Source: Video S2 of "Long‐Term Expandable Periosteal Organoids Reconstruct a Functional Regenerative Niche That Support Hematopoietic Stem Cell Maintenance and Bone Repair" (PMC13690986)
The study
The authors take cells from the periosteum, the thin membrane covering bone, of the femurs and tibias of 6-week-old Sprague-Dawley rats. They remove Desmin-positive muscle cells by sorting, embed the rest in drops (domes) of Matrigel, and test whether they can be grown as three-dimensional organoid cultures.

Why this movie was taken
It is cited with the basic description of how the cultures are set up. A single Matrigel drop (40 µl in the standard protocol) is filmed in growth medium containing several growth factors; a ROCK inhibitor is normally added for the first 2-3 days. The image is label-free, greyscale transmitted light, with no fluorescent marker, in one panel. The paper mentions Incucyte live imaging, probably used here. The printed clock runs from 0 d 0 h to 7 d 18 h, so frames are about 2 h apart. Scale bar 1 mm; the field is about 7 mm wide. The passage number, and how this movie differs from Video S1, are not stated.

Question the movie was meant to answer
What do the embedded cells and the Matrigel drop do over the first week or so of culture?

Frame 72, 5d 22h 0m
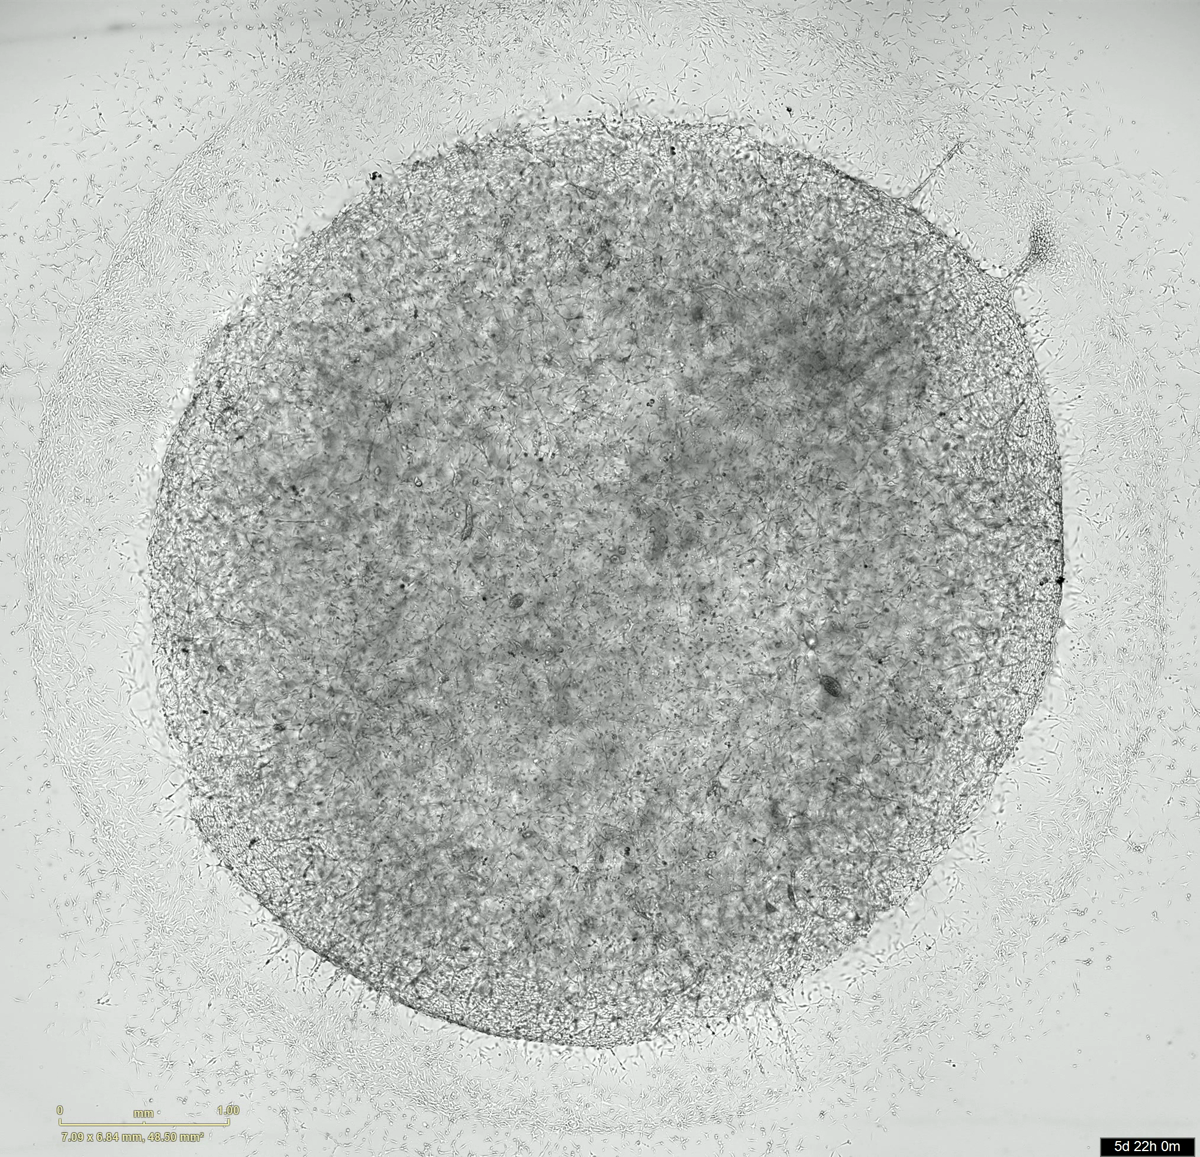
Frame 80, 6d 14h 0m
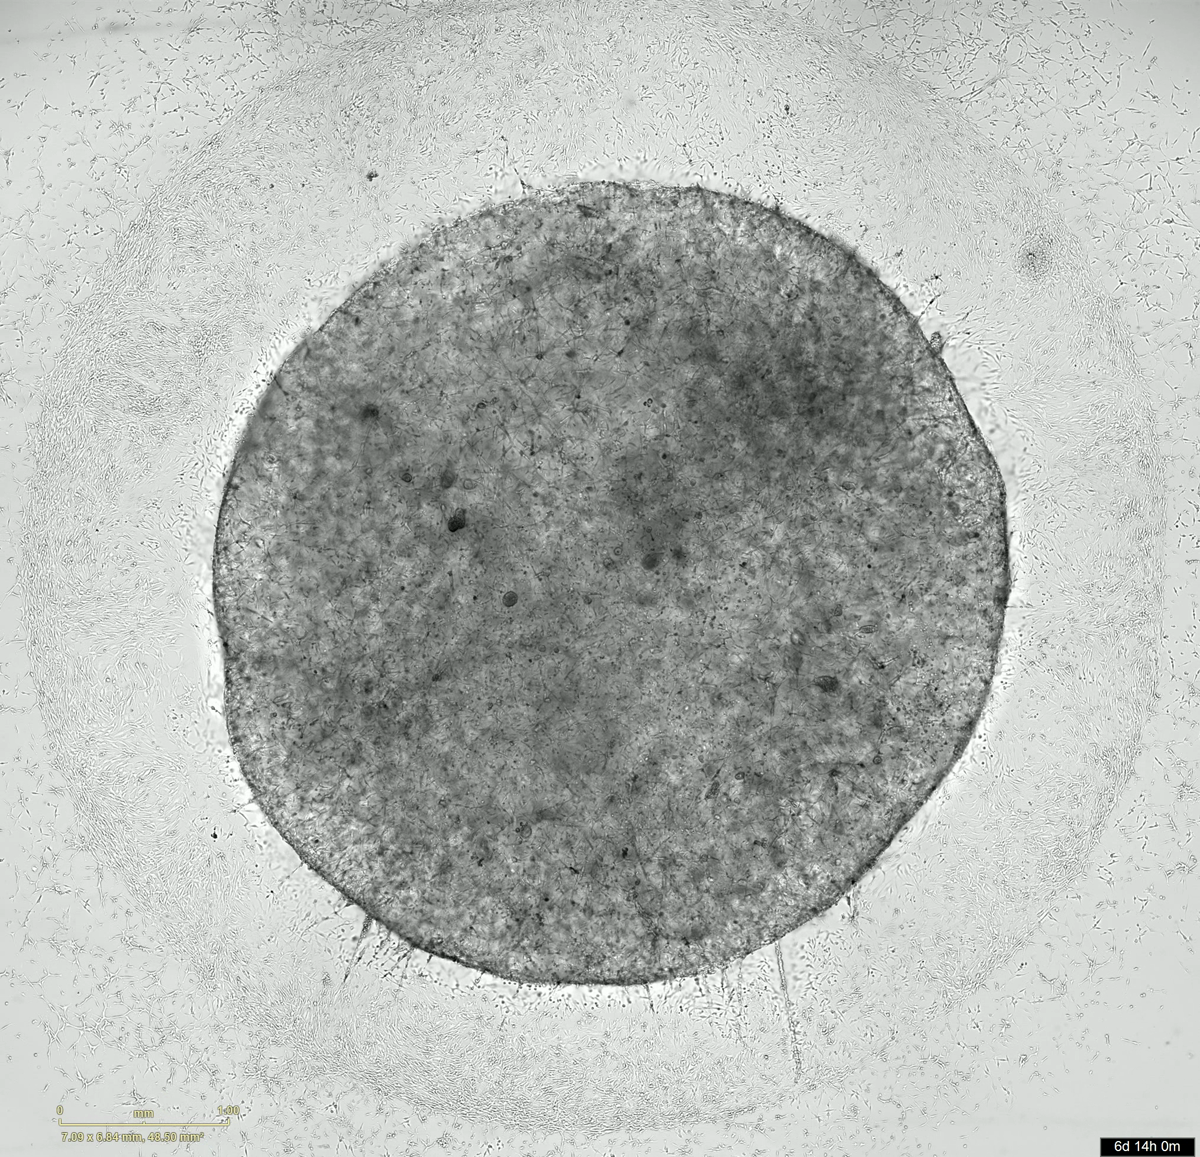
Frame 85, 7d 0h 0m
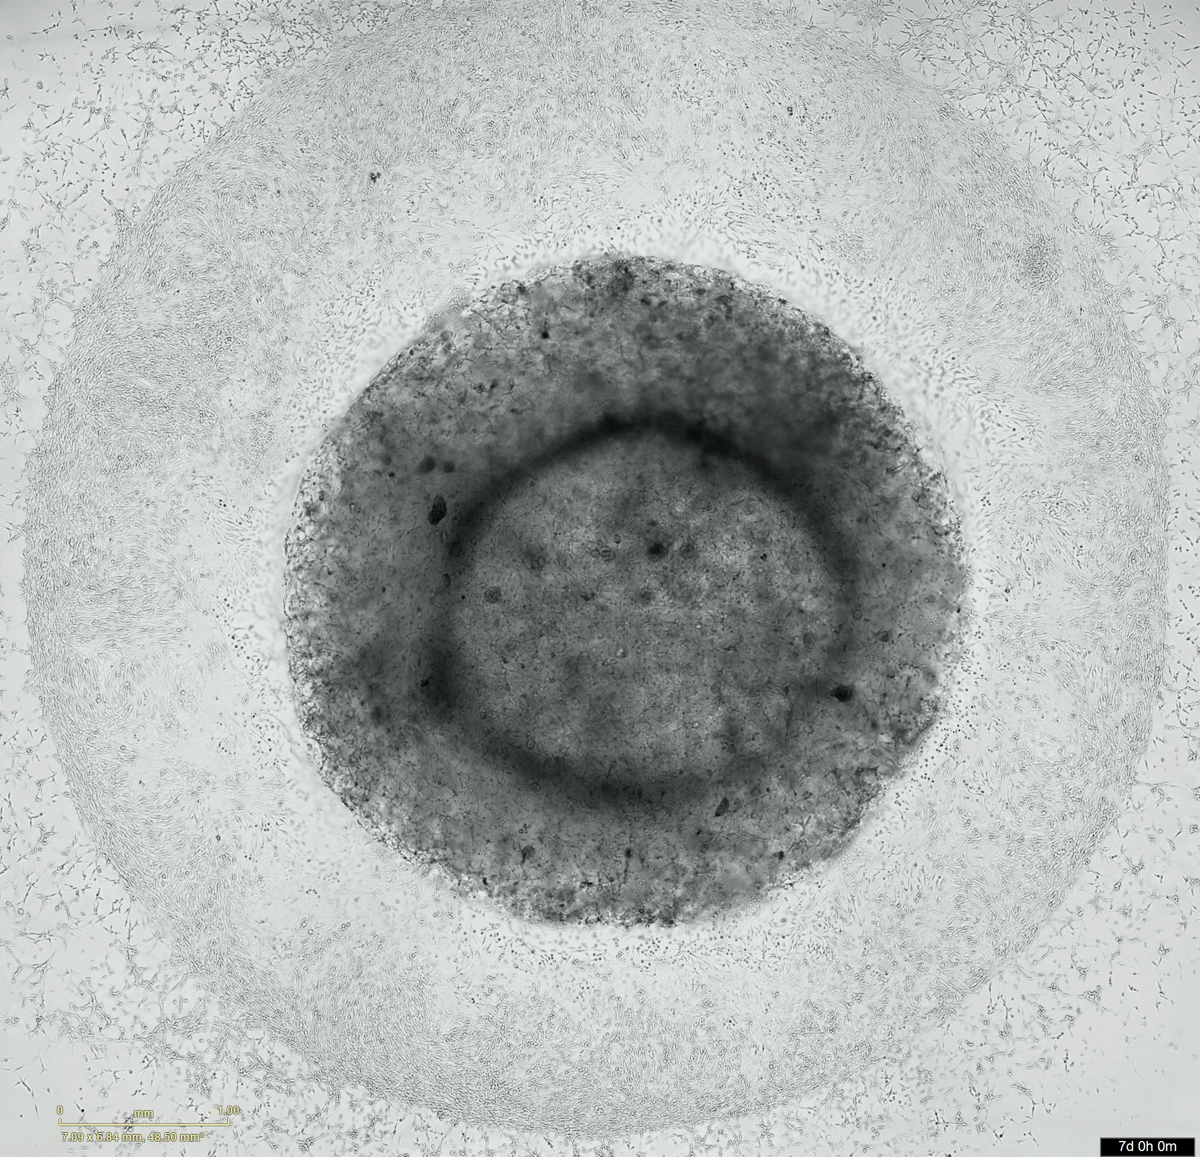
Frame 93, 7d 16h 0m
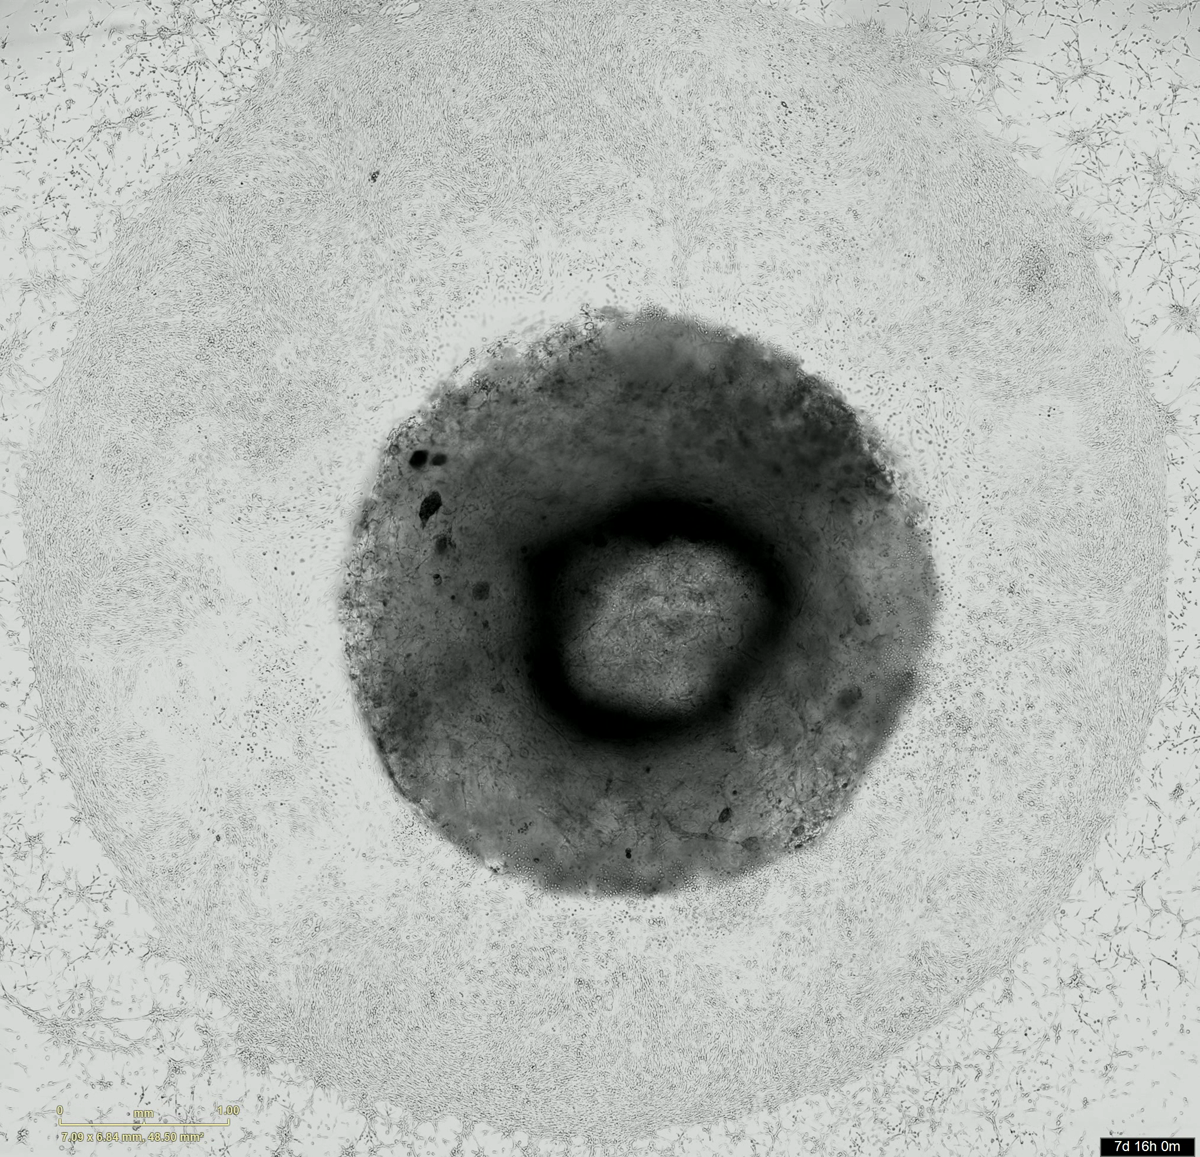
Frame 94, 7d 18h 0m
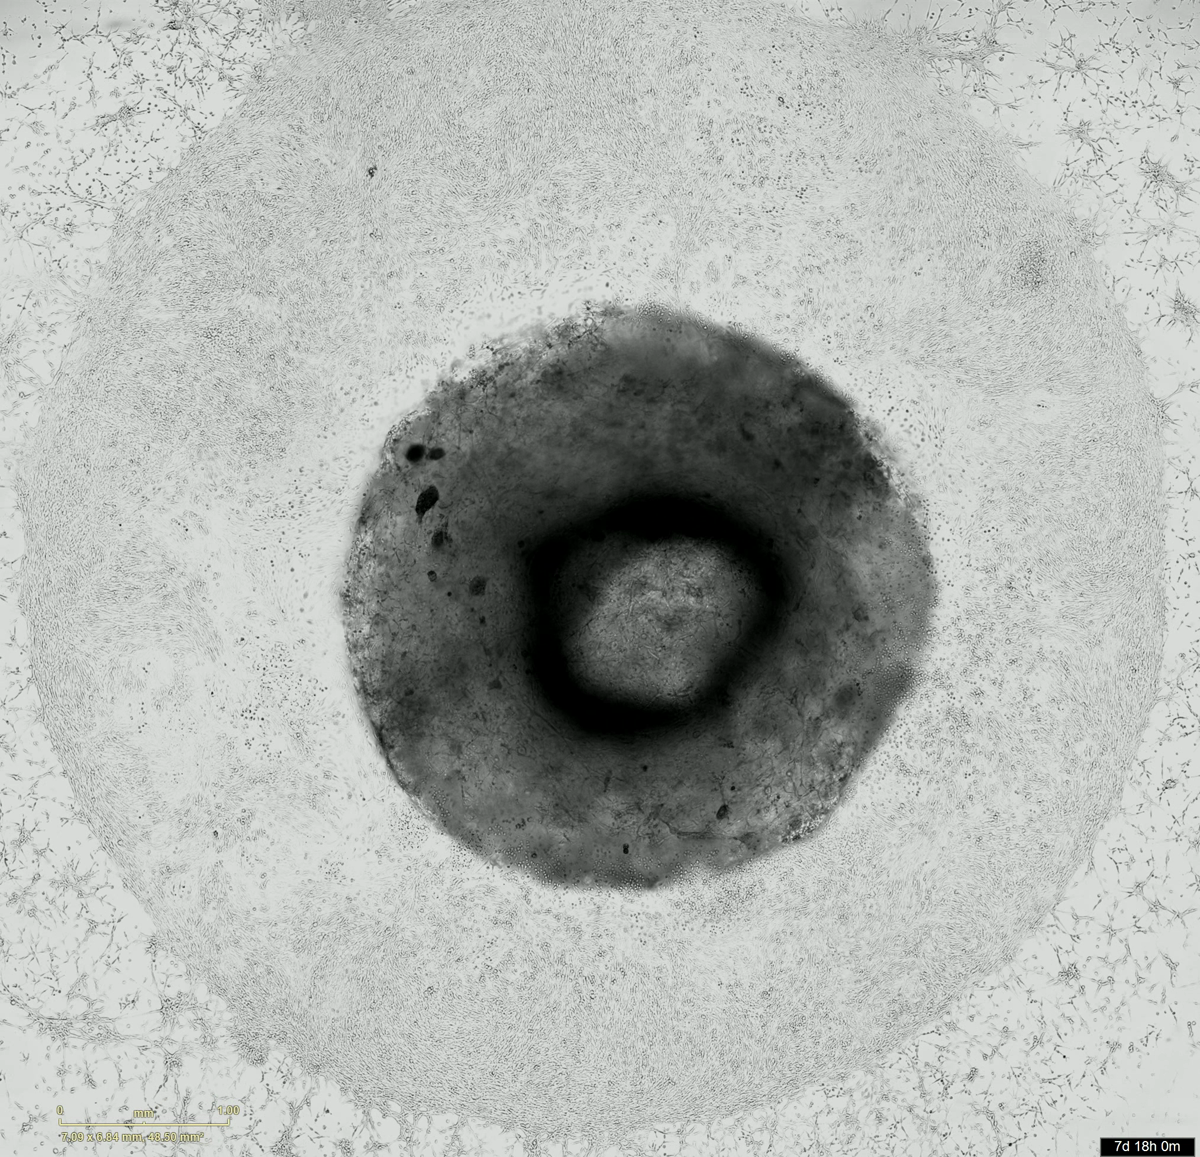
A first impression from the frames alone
A dark ring closes inside the drop like a drawstring once the last long tethers have let go. Seen: the last long tethers are gone by about 6d 16h. A dark arc appears at 6d 18h-6d 20h and closes into a ring. The opening narrows from about 3 to 1.1-1.2 mm, then nearly stops. The annulus between ring and outline is darker than the disc inside the ring, as expected of two stacked gel layers around a single-layer floor. A sharp body stays in focus while the ring passes it. Known: cell traction can fold supports freed from a substrate. Inference: the freed cell-gel sheet folds itself into a cup or pouch, so a shapeless drop gains a repeatable three-dimensional form without a mould. Alternatives are shading by a steepening dome and a circumferential contractile cable narrowing the opening.

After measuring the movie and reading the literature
A cell-filled gel drop seems to fold up
In one filmed gel drop full of bone-lining cells, after days of shrinking flat on the dish, the base began to widen while the outline kept shrinking and a dark ring closed above it, as if the drop were folding its rim up and inward.

No side view exists, and there is one drop, so the shape is inferred. The ring itself is real. The last long strands to the dish are present at 6d 14h and gone two hours later; an arc appears at 6d 18h and is a ring by 6d 22h. Its radius falls from 1.28 to 0.64 mm and stalls, while the outline falls from 2.05 to 1.74 mm.

Darkness alone would not show a fold: the air bubble in the opening frames also looks like a black annulus with a bright centre, by refraction. The annulus here is about 1.5, not 2, times as attenuating as the disc. Motion is more telling. At f62-72 interior and edge shrink together: 97 of 118 bodies move inward. At f78-86, as the ring forms, 16 of 16 move outward and 21 of 21 end nearer the outline; distances between bodies grow about 10%. The edge is thus moving through the material, as a fold line does. The ring's darkest line moves 2.1 times as fast as the outline, near the factor of two expected for a layer turned over at the outline; its inner edge gives 2.4, so the match is approximate. Bodies stay sharp as the ring sweeps past, so it lies above them. Dish magnification is unchanged over the two one-frame intervals measured and focus is steady, though one of those has few agreeing patches.

I infer that the rim rolls up over the base, probably because a contractile upper surface shortens more than the base. Against this, the folded length exceeds the earlier radius by 20%, more than the 10-16% base expansion, and a steepening solid dome or a skin retracting over recoiling gel is not excluded. A drawstring is untested, as nothing labels actin or myosin. Release as trigger is untested too: the base begins expanding 8-10 hours before the last strand goes, though it accelerates when it does. The other movie shows no margin and ends too early.

The paper describes surface migration, contraction and compaction, and reads out dome diameter; I found no mention of folding, and its figure images could not be opened. Folding by cell traction after release is known from cell-covered microplates, so this would be a new setting for a known principle. If the reading holds, late diameter loss in this drop is partly folding, not only compaction. Side-on imaging with beads at base, top and rim would settle it.

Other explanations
1. Shading by a steepening solid dome or bell, no fold (18%). For: refraction alone can make a black annulus with a bright centre, as the air bubble in the opening frames shows; the annulus is not doubled. Against: it does not predict a widening base, bodies approaching the outline, or a ring moving about twice as fast as the outline.
2. Skin of surface cells retracting over a recoiling gel (9%). For: released compression would explain the base expansion and its start before the last tethers go. Against: recoil should push the outline out, and it moves in.
3. Circumferential contractile cable as driver: may coexist with a fold. A dark rim line precedes the ring, but nothing labels actin or myosin. Cannot tell.
4. Undercut or dewetting, with the ring as a shrinking contact footprint (2%). Against: tissue outside the ring stays in focus at plate level and the base expands.
5. Focus, illumination, drift or magnification artefact (1%). Against: plate scale and sharpness are steady where measurable, while tissue scale changes 2.5% per frame.

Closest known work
Nearest opened: PMC3521028, Cell Origami (opened by keyword). Cell traction acting on the upper side of microplates lifts and folds them once detached from glass: the same principle of release then traction folding. It uses patterned rigid plates with prescribed hinges, and release is triggered by a needle or occurs by itself, with no gel drop. What is left as new: apparent unpatterned folding of a Matrigel drop, with its base expanding while the outline shrinks, in one drop.
PMC8046983, MSC cell sheets (opened by keyword): sheets released by cooling contract 2.4-fold in diameter and thicken 8-fold; no folding in the passages read.
PMC7537788, Incucyte collagen microgels (opened by keyword): label-free 2-hourly imaging scored by area; no folding or ring in the passages returned.
PMC6702460 (not opened; abstract): adherent gel discs, contraction read as diameter or area loss.
PMC9832972 (not opened; abstract) and PMC5001707 (not opened; abstract and title): contractile or cell-rich microtissue surface.
PMC3248374, bending of cell sheets (not opened; abstract): general embryonic mechanism.
Ten searches returned no Matrigel dome that folds into a cup.

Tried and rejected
Annulus as exactly two stacked layers: disc 0.31 against annulus 0.45, and attenuation is confounded by refraction. Exact factor of two: holds for the darkest line, not for the lumen edge (2.40). Conserved folded length: constant over f84-94, but 20% longer than the pre-fold radius, more than base stretch explains. My earlier product of patch fits (+15%) is replaced by the direct 10-16%. Ring radii before f84 were not used: the minimum jumps among dark patches. Dense chained tracking mostly breaks as the ring passes. Outline segmentation before f64 failed, so the outline-distance count for f62-72 was not used; threshold 190 failed. Plate-scale control failed for intervals of two frames or more, because plate cells migrate. Tether release as proven trigger: expansion begins before the last release. 'Repeatable form': one drop only.

